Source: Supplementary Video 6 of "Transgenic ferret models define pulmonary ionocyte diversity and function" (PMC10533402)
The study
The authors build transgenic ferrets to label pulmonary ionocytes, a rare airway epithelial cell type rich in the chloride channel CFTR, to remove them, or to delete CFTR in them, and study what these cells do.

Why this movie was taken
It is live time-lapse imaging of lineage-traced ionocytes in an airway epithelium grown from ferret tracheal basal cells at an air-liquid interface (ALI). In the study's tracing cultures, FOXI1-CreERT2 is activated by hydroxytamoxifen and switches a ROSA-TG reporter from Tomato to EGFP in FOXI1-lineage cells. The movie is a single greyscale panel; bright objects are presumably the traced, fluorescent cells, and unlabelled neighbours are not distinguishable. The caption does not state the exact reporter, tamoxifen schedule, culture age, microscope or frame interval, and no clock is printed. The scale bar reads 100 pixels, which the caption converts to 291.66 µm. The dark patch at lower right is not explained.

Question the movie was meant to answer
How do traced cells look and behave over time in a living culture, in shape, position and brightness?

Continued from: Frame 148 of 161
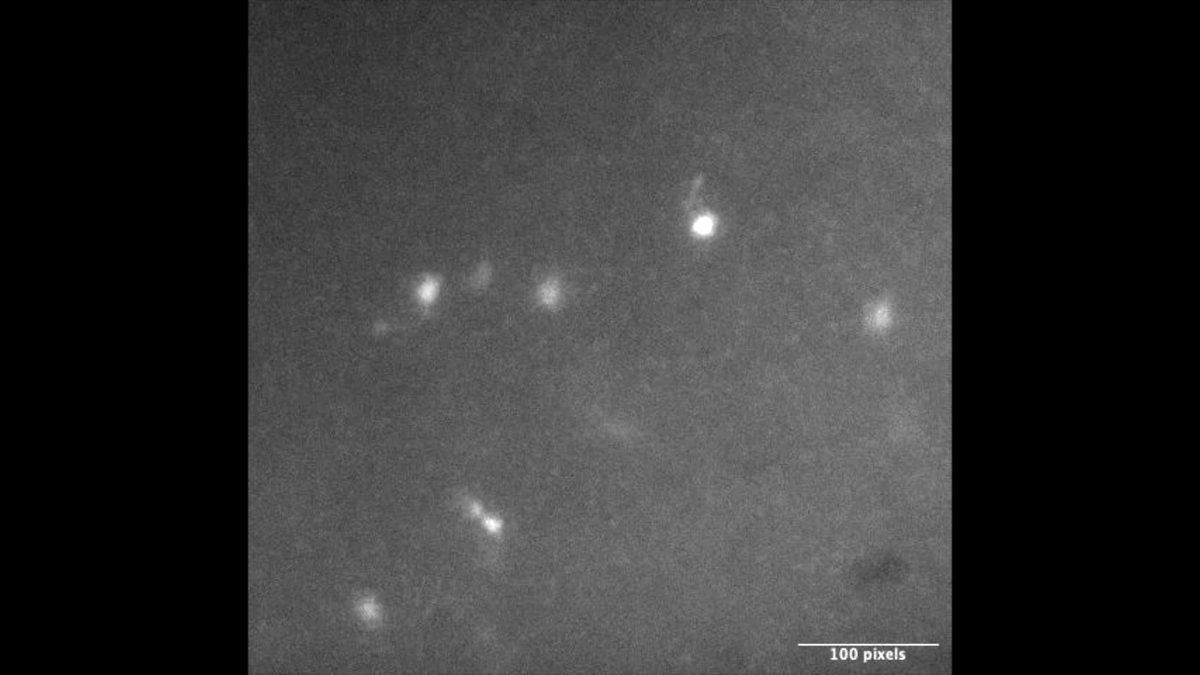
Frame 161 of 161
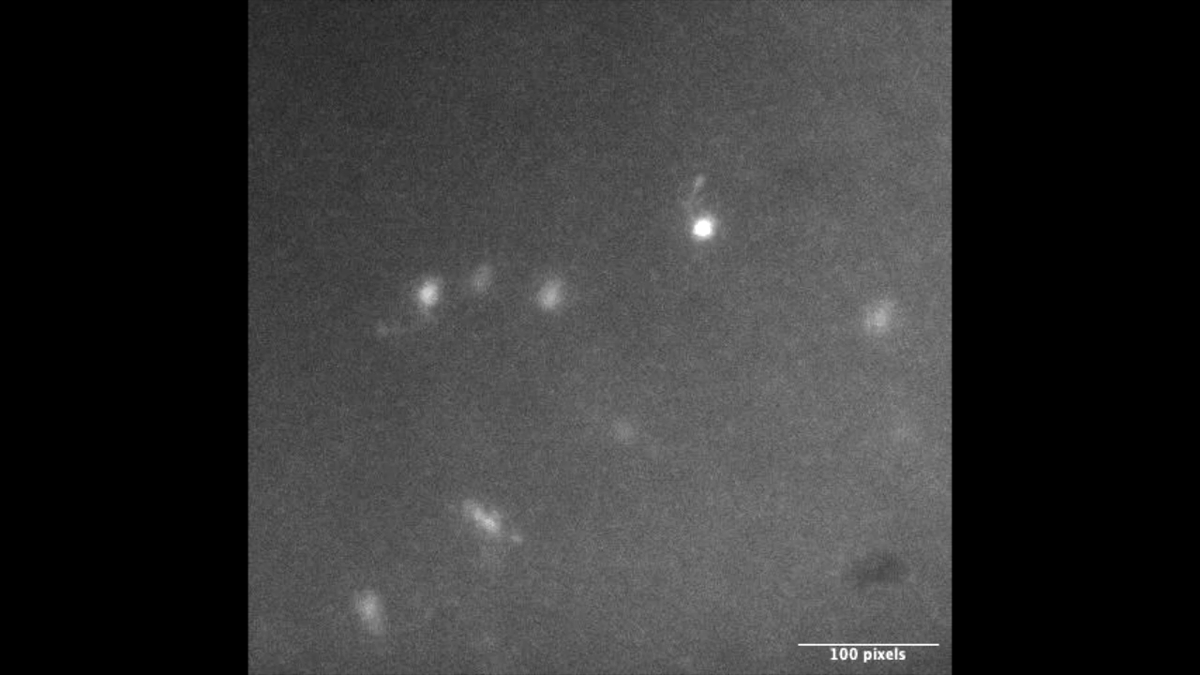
The lower-left FOXI1-lineage signal probably sends out a new process as the culture reaches 12 h. Its lower swelling lengthens first, then a thin stalk appears and ends in a small spot about 60 µm beyond it, along the body's axis. Meanwhile the two swellings merge into a dimmer, more even bar, so the two-part arrangement I called lasting was itself transient. Reporter-filled cytoplasm may be feeding the outgrowth, as the bulb-tipped process of the upper-left cell suggests, although a hidden part coming into focus is possible.

The upper-left process stays near 125 µm, but its stalk becomes more continuous even as the display dims, further supporting attachment. The brightest cell's process also holds near 100 µm. The corner cell elongates and the central smear tightens into a spot, perhaps through tilt or depth.

Over 12 h, cell bodies largely keep their spacing, without clear migration or division, while several probably remodel processes. What those processes do is not tested here.

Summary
FOXI1-lineage ionocytes are sparse in this ferret airway epithelium, and are known to be rich in CFTR. Permanent reporter expression shows their shapes but not ion transport. The best-tracked bodies stayed nearly fixed for 12 h (by the movie's own clock), apart from shared drift, while several cells probably remodelled thin processes. The upper-left cell extended one from about 7 h to just after 8 h, to roughly 100 µm at about 0.5–1 µm/min, then episodically to about 125–135 µm, where it held. The brightest cell's side stub lengthened from about 9 h, to roughly 100 µm. In the lower-left signal, an upper process grew to about 140 µm by 9 h, shortened to about 75 µm, regrew to about 130 µm by 10 h and shortened again, while a short outgrowth appeared at the opposite end by 12 h. Growing, holding and retracting in place suggests cytoskeletal remodelling in anchored cells, though neither cytoskeleton nor junctions are visible. One small central cell lost its signal just before 4 h and never regained it; the neighbouring diffuse cell that grew bright by 8 h is a different cell. Shedding, death or a lasting move out of the focal plane would all fit.

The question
Partly. Shape is answered best: frames 56, 103, 110, 118, 133 and 161 show processes appearing, curving, lengthening and shortening on persistent bodies. The study's Video 7 labels similar appendages on ionocytes in tracheal whole mounts. Position is clear for the brightest, upper-left and corner cells, but not everywhere. The lower-right signal of frame 1 faded by about 1 h and did not return; the cell later seen at the lower edge lies about 320 µm away. The central elongated signal also changes shape and fades. Brightness is not answered, because background, display scaling and focus change too. Bodies look about 45 µm wide, roughly twice the body width of the ionocyte in the study's Video 3, so blur or a scale error makes absolute lengths uncertain.

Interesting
1. Process growth is episodic and reversible, with a bulbous tip that gathers and spreads in the upper-left cell (frames 95–161) and a full extend, retract and regrow cycle in the lower-left one (frames 105–125). Ionocytes might be sampling neighbours or nerves. Fairly confident of extension, less so of full retraction, and not of purpose. Test with confocal stacks, membrane and actin reporters, cytoskeletal inhibitors, and co-culture with labelled candidate partners.

2. The lower-left signal loses its upper process while an outgrowth appears opposite (frames 133–161), after signal shifts between swellings. One cell may be reversing its polarity and moving cytoplasm, or two cells may overlap. Low to moderate confidence. Test with multicolour clonal labels, a nuclear marker and local photoactivation.

3. Traced signals vanish and appear at separate sites. The lower-right cell, the small central cell and the upper-right group of the early frames are gone by frame 56, and the lower-edge cell by frame 133. New signals emerge without visible travel at the lower edge by frame 21, toward the right by frame 85 and beside the upper-left cell by frame 95. This could be shedding, death, late labelling or cells changing depth. Low confidence in which. Test with frequent three-dimensional tracking, a death dye and apical wash collection.

